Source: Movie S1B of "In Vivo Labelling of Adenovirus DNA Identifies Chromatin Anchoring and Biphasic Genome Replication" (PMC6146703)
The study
The authors adapt ANCHOR3, a DNA-tagging system derived from bacteria, to image adenovirus genomes in living cells. A fluorescent protein, OR3-GFP, is designed to bind and accumulate on a short DNA sequence (Anch) inserted in the viral genome.

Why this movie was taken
It belongs to a set of three comparing mock infection, virus without Anch and virus with Anch. This is the virus without Anch (Ad5-ΔE1ΔE3-GFP, a replication-deficient vector that carries a GFP gene). Human U2OS cells stably expressing mCherry-TAF-Iβ were transfected with OR3-GFP and filmed from about 3 h after infection. TAF-Iβ is a cellular protein that earlier work showed binds protein VII on imported viral genomes, so it serves as an independent genome marker. Left: OR3-GFP (green); middle: mCherry-TAF-Iβ (magenta); right: overlay. Spinning-disk confocal, single optical section, one frame every 3 s, about 2 min; the printed clock reads minutes:seconds. No scale bar.

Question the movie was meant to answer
How are the two markers distributed in a cell infected with virus lacking Anch, how do they compare with each other, and does this change over time?

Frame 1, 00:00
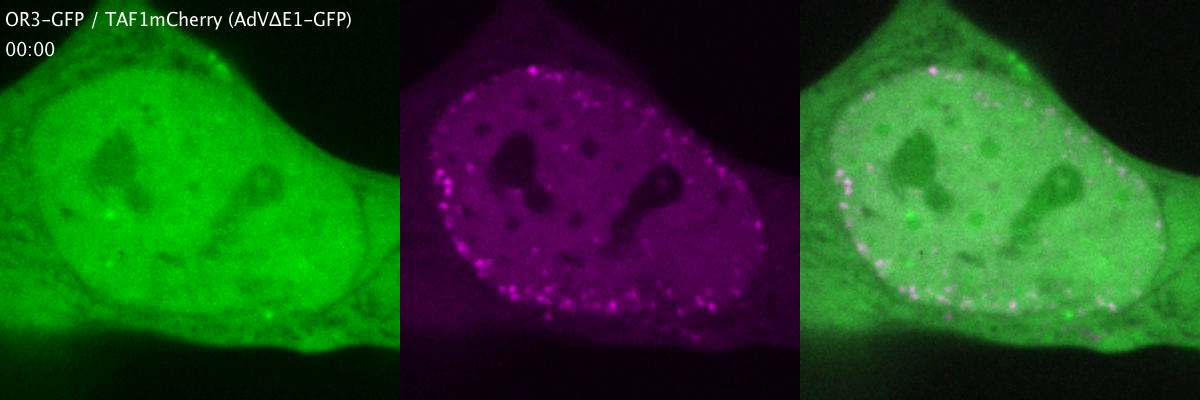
Adenovirus delivers its DNA to the nucleus still packed with the viral core protein VII, and the host chaperone TAF-Iβ binds that protein VII after import. In this U2OS cell, many genomes have probably already been delivered: mCherry-TAF-Iβ forms dozens of bright puncta, most of them along the nuclear periphery and few in the interior. This is one optical section, so genomes above and below are missed. The remaining TAF-Iβ is diffuse in the nucleoplasm and depleted from the nucleoli and several smaller round bodies.

OR3-GFP should concentrate only where it finds Anch, which this virus lacks, so the cell tests whether OR3 gathers on viral genomes without its target. At this moment it does not visibly do so. OR3-GFP fills the cytoplasm and, slightly more strongly, the nucleus, is reduced in nucleoli, and shows no array of spots matching the TAF-Iβ puncta. Any GFP made from the vector's own gene would add to this diffuse pool, though probably little by 3 h.

A few OR3-GFP spots do exist. Two sit close together at the cell edge above the nucleus and one lies just outside the nucleus on its other side. The brightest nuclear one lies between the first nucleolus and a small TAF-Iβ-poor body, beside that body rather than in it and far from any TAF-Iβ punctum, so it is probably not a genome; what OR3-GFP gathers on there cannot be told.

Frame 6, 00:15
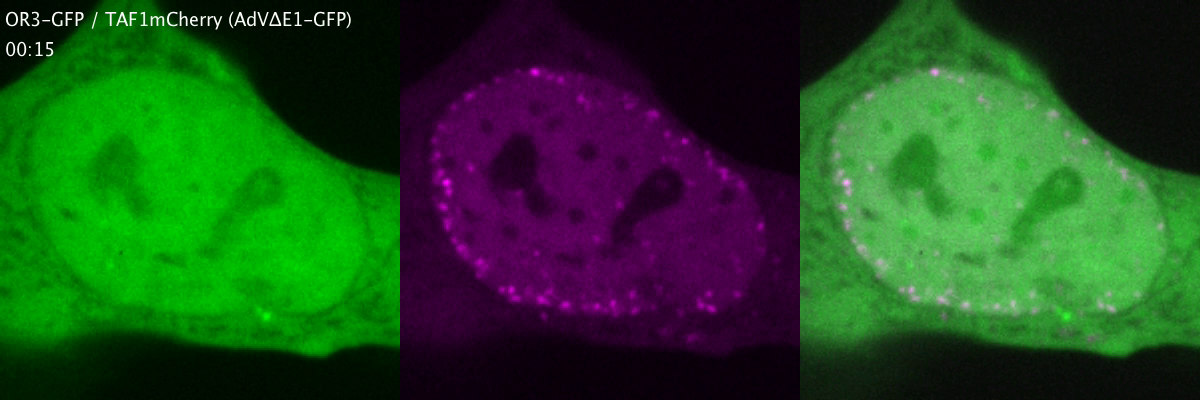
The TAF-Iβ-marked genomes stay essentially in place for these 15 seconds. Puncta along the nuclear periphery keep their arrangement, with only slight shifts within the crowded groups, as expected if the viral DNA is confined there, perhaps by surrounding chromatin or attachment near the nuclear envelope. Earlier imaging of EGFP-TAF-Iβ in U2OS cells also found confined movement (PMC4557953). The lasting puncta do not mean the same TAF-Iβ molecules stay bound, since bound and free protein could exchange unseen.

OR3-GFP still gathers on none of these genomes. Its brightest nuclear spot fades, returns at 00:09 and is nearly lost by 00:15, always beside the persistent TAF-Iβ-poor body. The flicker probably reflects a small OR3-GFP focus moving in and out of the thin optical section, rather than repeated assembly and loss. The pair of OR3-GFP spots at the upper cell edge dims steadily and is almost gone by 00:15, probably also leaving the section. The spot in the cytoplasm just outside the nucleus persists without a matching TAF-Iβ punctum, so spot formation alone does not identify a genome.

Between the nucleoli, a second, smaller TAF-Iβ-poor body becomes distinct near a larger one, still clearly separate from it.

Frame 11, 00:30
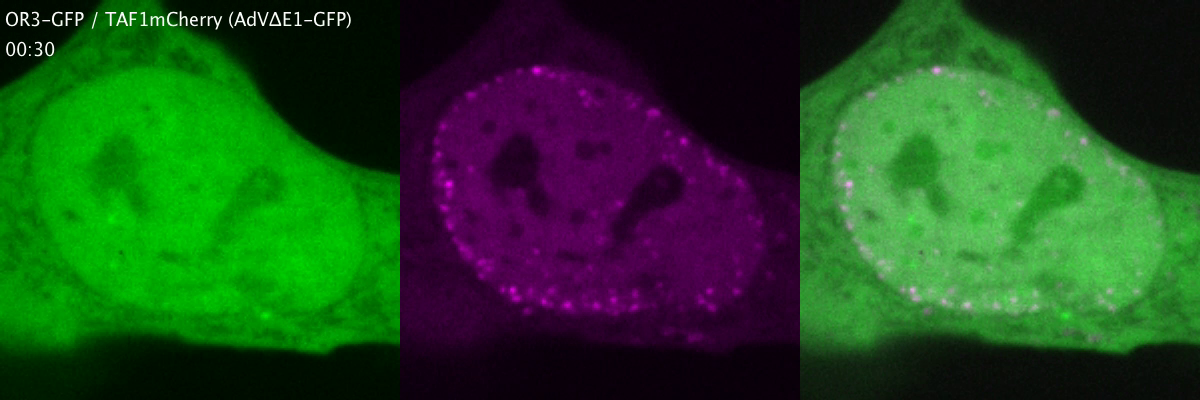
The viral genomes remain confined and OR3-GFP still ignores them. TAF-Iβ puncta hold their order along the nuclear periphery for a second 15 seconds with only local jitter, while OR3-GFP stays diffuse at those sites, as expected without Anch.

Two TAF-Iβ-poor bodies between the nucleoli meet. The smaller one keeps its distance until about 00:24, then closes the gap and touches the larger one by 00:30, making a two-lobed profile. Such bodies are therefore mobile, unlike the genomes. They exclude TAF-Iβ but admit OR3-GFP, whereas nucleoli are poor in both, so the two proteins partition differently even without viral DNA to bind.

The nuclear OR3-GFP spot returns sharply at 00:21, then dims but is still visible at 00:30. It has shifted slightly along the side of the same TAF-Iβ-poor body, which supports one small focus moving around and through the section rather than new foci forming. The cytoplasmic OR3-GFP spot also persists, still without a TAF-Iβ partner.

Not every TAF-Iβ spot need be an imported genome, either: a few faint ones lie in the cytoplasm below the nucleus, in OR3-GFP-poor patches. They may be vesicles holding mCherry, which resists acid and stays fluorescent in lysosomes (PMC3931630).

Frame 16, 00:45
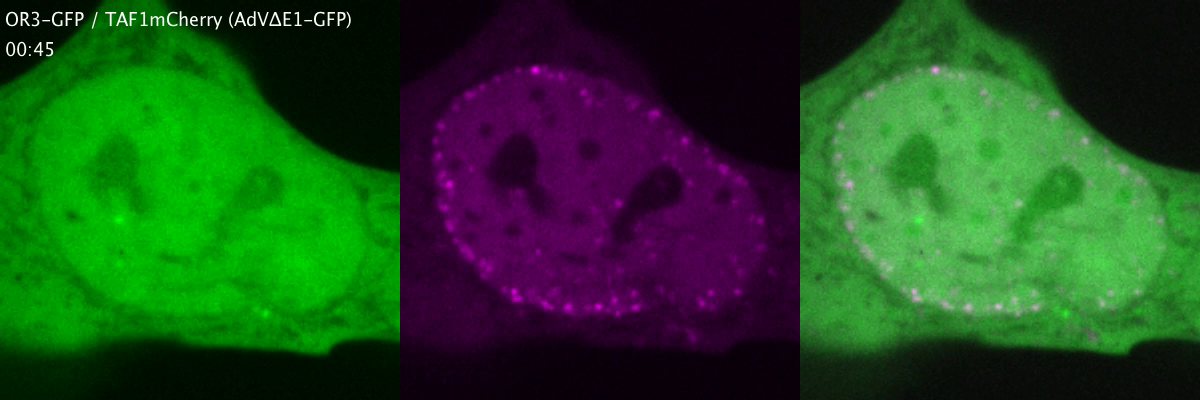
The imported genomes stay confined and OR3-GFP still does not mark them. After 45 seconds the TAF-Iβ puncta still line the nuclear periphery in much the same order, and OR3-GFP shows no matching array, consistent with OR3 needing Anch.

Between the nucleoli, the two touching TAF-Iβ-poor bodies probably fuse. They form one elongated profile at 00:33 to 00:36 and a rounder one by 00:39, and the product keeps a profile roughly 40% larger than the bigger body had alone. Visible approach, contact, rounding and lasting growth fit coalescence of two liquid-like nuclear bodies better than one lobe leaving the section, though a single plane cannot exclude overlap. Which bodies they are is unknown.

The interior OR3-GFP focus below a nucleolus is weak at 00:33, then strengthens and remains bright from 00:39 to 00:45, a little farther along the side of its TAF-Iβ-poor neighbour. Its return fits a focus drifting back into the optical section, although local accumulation cannot be excluded. A fainter focus deeper in the nucleus flickers below it, and another appears briefly in the upper nucleus around 00:33 to 00:36. Small OR3-GFP foci are therefore not unique to one place, but none is convincingly a TAF-Iβ-marked genome.

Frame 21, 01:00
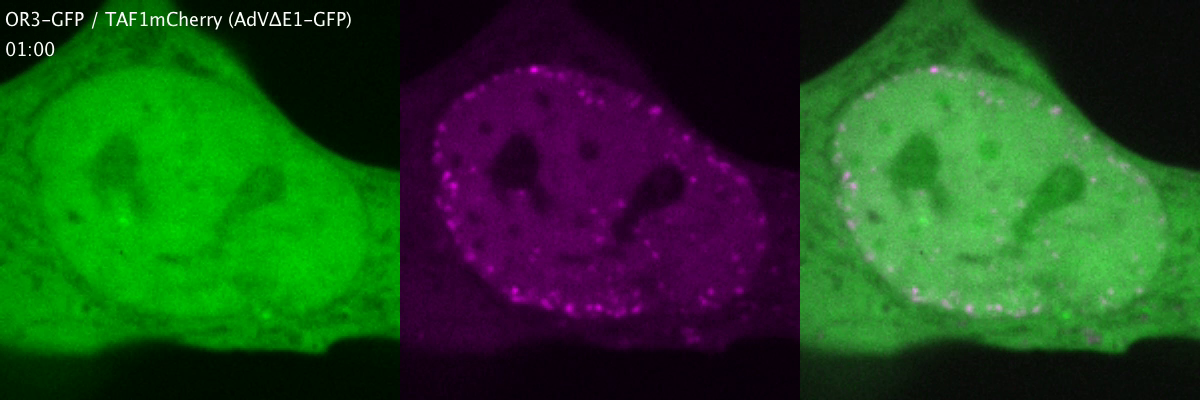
The TAF-Iβ-marked genomes remain confined after a full minute, and OR3-GFP still builds no array on them. The peripheral puncta keep their broad order while individual spots brighten, dim or shift slightly; those that can be followed typically move less than 1% of the nucleus's length in a minute, and their spread grows more slowly than free diffusion would give. Some puncta also lie inside the nucleus, several in a loose arc running from the second nucleolus toward the lower rim. Thin OR3-GFP-poor lines cross the nucleus near that arc's lower part, which favours genomes along an infolding of the envelope, although genomes free in the nucleoplasm are not excluded.

The OR3-GFP focus below the first nucleolus nearly vanishes at 00:48, is bright again by 00:51, weakens at 00:57 and partly recovers by 01:00. Such quick returns close to the same TAF-Iβ-poor body favour one loosely held focus crossing the focal plane over repeated assembly. The cytoplasmic OR3-GFP spot persists but dims.

The merged TAF-Iβ-poor body between the nucleoli stays single, round and enlarged, as expected after a completed fusion.

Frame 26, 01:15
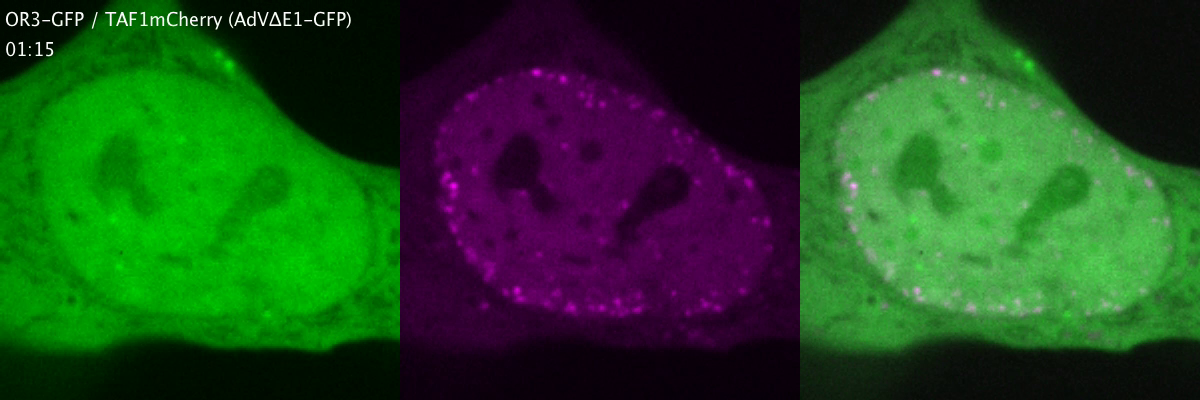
The viral genomes at the nuclear rim remain confined, and OR3-GFP still forms no array on them. Deeper inside, many TAF-Iβ puncta in the loose arc beyond the second nucleolus fade together by 01:15, while the rim puncta persist. TAF-Iβ release or genome loss would be unlikely to hit neighbours in step. More probably the nucleus and the optical section shifted slightly against each other, since the lower lobe of the first nucleolus also becomes more distinct and the OR3-GFP-poor lines near the arc fade. The shared fading fits genomes lying along one sloping surface, such as an envelope fold, without proving it.

The OR3-GFP cluster at the upper cell edge returns, faint at 01:09 and bright by 01:12 to 01:15, with the same two-spot layout it had at the start and no TAF-Iβ partner. It is probably the same structure re-entering the section rather than a new assembly, and may be vesicles or protein clusters. The nuclear focus below the first nucleolus is weak at 01:03 to 01:06 and clear again from 01:09 to 01:15.

Outside the nucleus, a TAF-Iβ spot appears at 01:03 near the border facing the first nucleolus and stays there. With no OR3-GFP spot and a cytoplasmic position, it need not be an imported genome.

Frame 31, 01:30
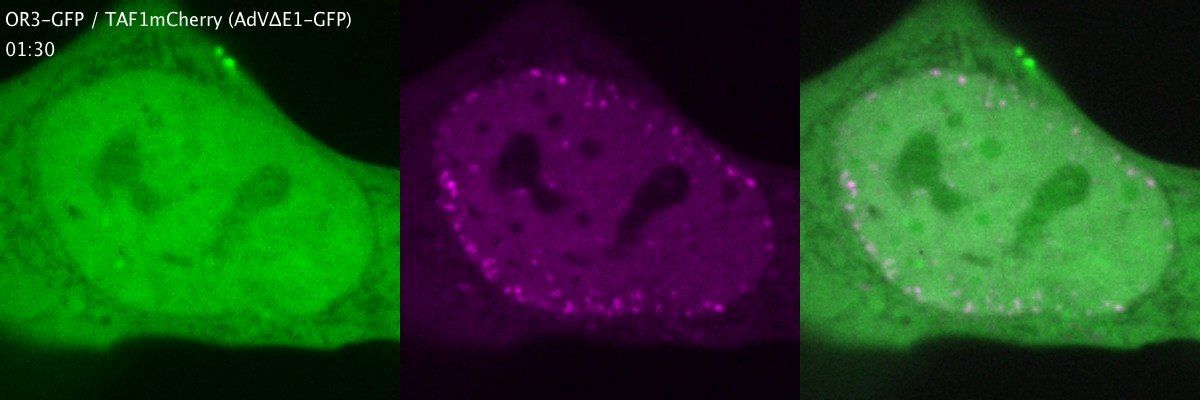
The genomes at the nuclear rim stay confined and OR3-GFP still forms no array on them, while cytoplasmic bodies travel. A TAF-Iβ spot that sat just outside the nucleus until 01:21 moves along the nuclear border, away from the lower rim, covering about 8% of the nucleus's length in the six seconds to 01:27. That is several times what a tracked rim genome moves in a minute. A small OR3-GFP-poor body nearby ends closer to the cell edge, the other way, though it drops from view on the journey. Both are probably vesicles or organelles carried on the cytoskeleton, and the TAF-Iβ spot may hold mCherry in a lysosome. The cell is therefore dynamic, so the near-stillness of the nuclear puncta probably reflects restraint within the nucleus.

The loose arc of interior puncta remains mostly faint, and the OR3-GFP spot in the cytoplasm beneath the nucleus keeps dimming, both in keeping with a slight shift between cell and section. A TAF-Iβ-poor, OR3-GFP-permissive body just inside the right nuclear rim, present since the start, stays in place.

The OR3-GFP focus below the first nucleolus is lost at 01:18 to 01:21, returns by 01:24 to 01:27, then weakens. The cluster at the upper cell edge persists and brightens, still with no TAF-Iβ partner.

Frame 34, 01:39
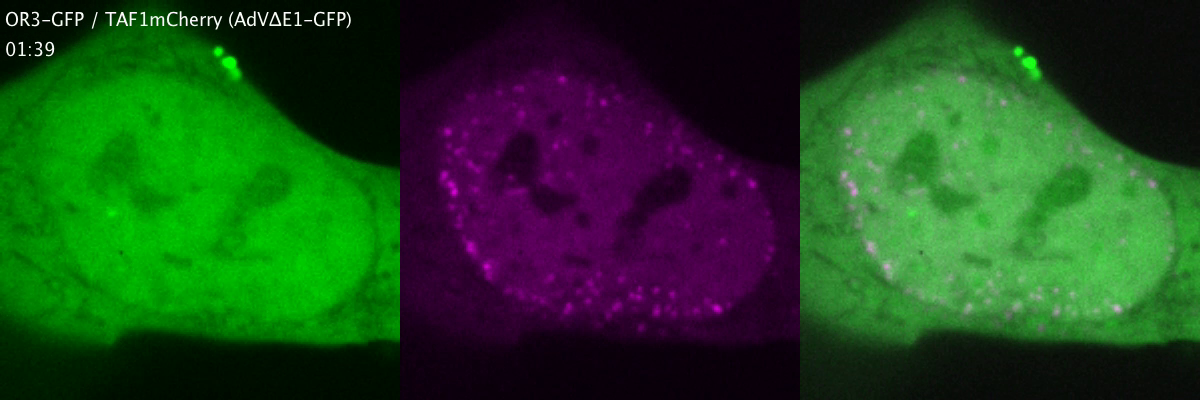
The genomes probably have not moved inward. Instead, the nucleus and the optical section seem to have shifted against each other, so the section now grazes more of the sloping envelope. From 01:33 to 01:39, TAF-Iβ puncta spread from a thin rim into a broader band, clearest along the lower and left nuclear margins, while the brightest spots at the top of the nucleus dim. Both nucleoli change profile too, the first narrowing between its lobes. Dozens of genomes migrating together within seconds is unlikely, whereas a shell of genomes near the envelope, cut more obliquely, would look like this.

The newly exposed puncta also lack OR3-GFP spots, extending the negative result to genomes not seen before. The OR3-GFP focus below the first nucleolus is bright again at 01:36 to 01:39 as the deeper one fades, so the two probably lie at different heights. The cluster at the upper cell edge enlarges, gaining a third lobe by 01:36, still without TAF-Iβ.

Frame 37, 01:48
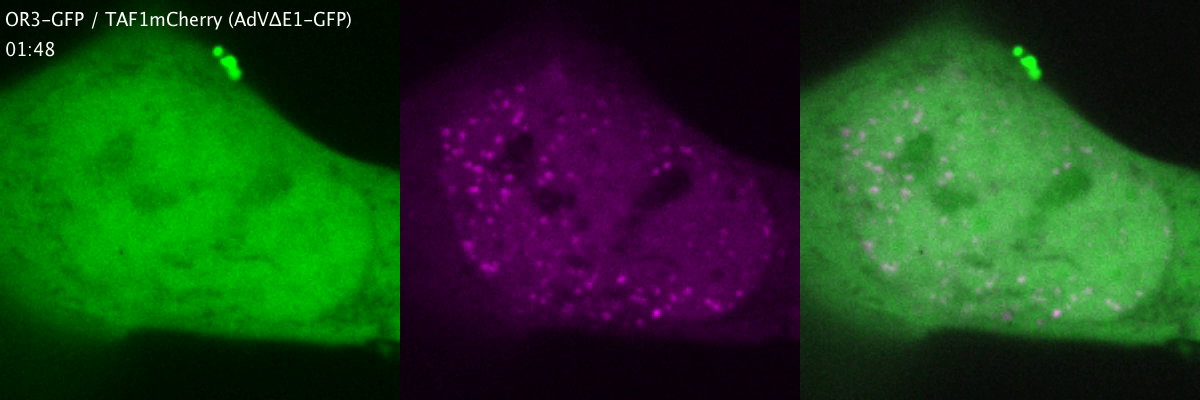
The genomes probably lie as a shell close to the nuclear envelope, which the optical section is now cutting nearly face-on across the left side of the nucleus. From 01:42 to 01:48, TAF-Iβ puncta spread from the left margin to surround the first nucleolus, and a short row appears along the upper edge of the second. Both nucleoli shrink and lose contrast, the small TAF-Iβ-poor bodies largely disappear, and the OR3-GFP boundary between nucleus and cytoplasm softens, all expected near the nuclear surface. Dozens of genomes migrating inward would not explain these joint changes.

OR3-GFP still forms no matching spots on this much larger sample of genomes. Its focus below the first nucleolus blurs at 01:42, is almost gone by 01:45 and lost by 01:48, as if left behind deeper in the nucleus. A thin, curved OR3-GFP-poor line below the second nucleolus becomes clearer, possibly an envelope fold. The cluster at the cell edge persists, still without TAF-Iβ.

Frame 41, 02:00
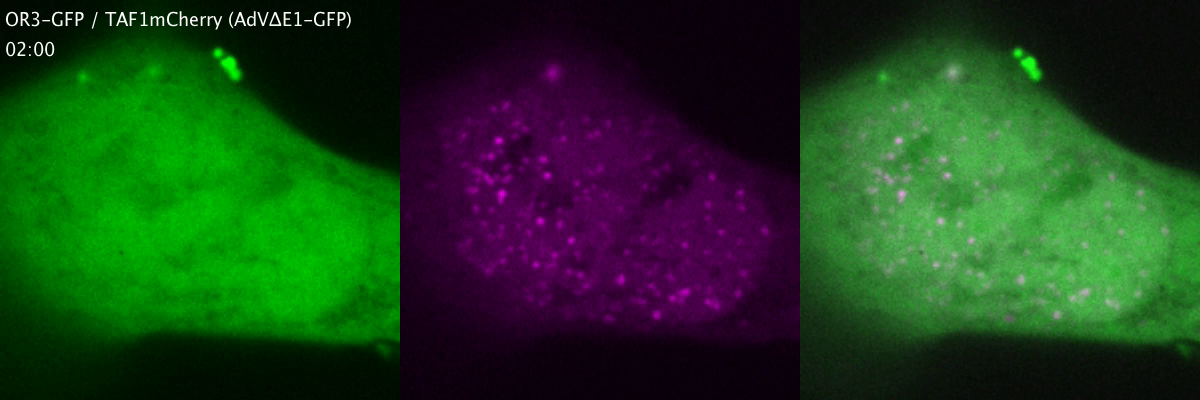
The section probably now grazes the nuclear surface almost everywhere, showing that genomes line this whole face of the nucleus. From 01:51 to 02:00, TAF-Iβ puncta progressively appear between the nucleoli and across the right half of the nucleus, while puncta at the far left and lower-left margin dim. Both nucleoli nearly fade out and the right nuclear border softens, again favouring a changing cut over mass movement of genomes.

OR3-GFP still forms no matching array, so without Anch the two markers stay distinct to the end of the movie.

One spot carries both: in the cytoplasm above the nucleus, a diffuse TAF-Iβ spot and a fainter OR3-GFP spot at the same place are both visible by 01:54 and brighten together to 02:00. Their joint rise fits one object entering the section rather than OR3-GFP being recruited to it. It is larger and more diffuse than the nuclear puncta, so it is probably a vesicle or protein aggregate rather than a tagged genome. A neighbouring OR3-GFP spot, emerging from 01:51, lacks TAF-Iβ, as does the persisting edge cluster.

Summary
Adenovirus delivers protein VII-packed DNA to the nucleus, where TAF-Iβ binds protein VII and so reports imported genomes. OR3-GFP reports a genome only if it carries Anch, which this virus lacks. From 00:00, mCherry-TAF-Iβ forms dozens of puncta, mostly along the nuclear periphery, above a diffuse nucleoplasmic pool. Until about 01:30 they only jitter locally, typically less than 1% of the nucleus's length per minute, so the genomes are probably confined. OR3-GFP stays diffuse in nucleus and cytoplasm, with a few foci that do not follow the TAF-Iβ pattern. One nuclear focus flickers beside the same TAF-Iβ-poor body, probably crossing the focal plane. Meanwhile two TAF-Iβ-poor bodies approach, touch at 00:30 and apparently fuse by 00:39. From 01:33 to 02:00, TAF-Iβ puncta spread from the rim across the nucleus while the nucleoli shrink and fade and the nuclear border softens. This fits a section moving toward the nuclear surface, exposing a shell of genomes, better than mass genome migration. OR3-GFP forms no matching array there either.

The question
TAF-Iβ is punctate and OR3-GFP is mainly diffuse, and the two do not form a shared set of nuclear spots. The frames at 00:00, 00:30 and 01:15 show this at the rim, and 01:39 and 02:00 extend it to many more puncta. OR3-GFP is only about 2% above its surroundings at TAF-Iβ puncta, little more than beside them. The apparent redistribution of TAF-Iβ is probably a changed section, so the relationship between the markers is stable over two minutes. The companion movies support this reading: the mock-infected cell has diffuse nuclear TAF-Iβ without puncta, and in the Anch-virus cell OR3-GFP forms many rim foci and rises about 25% at the strongest TAF-Iβ puncta. Each condition is one cell, and diffuse GFP, including any made from the vector, could hide weak binding.

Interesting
First, TAF-Iβ puncta seem to form a peripheral shell with little motion, and confined TAF-Iβ dots were reported before in U2OS cells (PMC4557953). Genomes may be held near their entry sites by chromatin or the lamina. I am fairly confident of the shell and unsure of the tethering. Fast z-stacks with a lamin marker, then particle tracking after lamin depletion, would test both.

Second, the nucleus shows structure without Anch: an OR3-GFP focus keeps returning at the side of one TAF-Iβ-poor body (00:00, 00:21, 00:45, 01:39), and two other such bodies between the nucleoli merge (00:24 to 00:39), leaving a profile about 40% larger. The merger is probable, and suggests liquid-like bodies; their identity, and what the focus is, are unknown. Volumetric imaging comparing OR3-GFP with GFP alone, with PML, coilin and speckle markers, would help.

Third, an OR3-GFP cluster at the cell edge is present at 00:00, fades by about 00:18 and returns from 01:09, always without TAF-Iβ; one cytoplasmic TAF-Iβ spot travels along the nuclear border (01:21 to 01:27), and one diffuse cytoplasmic spot carries both markers by 01:54. The mock-infected cell also has a bright cytoplasmic OR3-GFP spot, so such spots do not require virus. Vesicles or aggregates are plausible, with low confidence. Lysosome dyes, capsid labelling and viral DNA labelling would separate these from incoming virus.

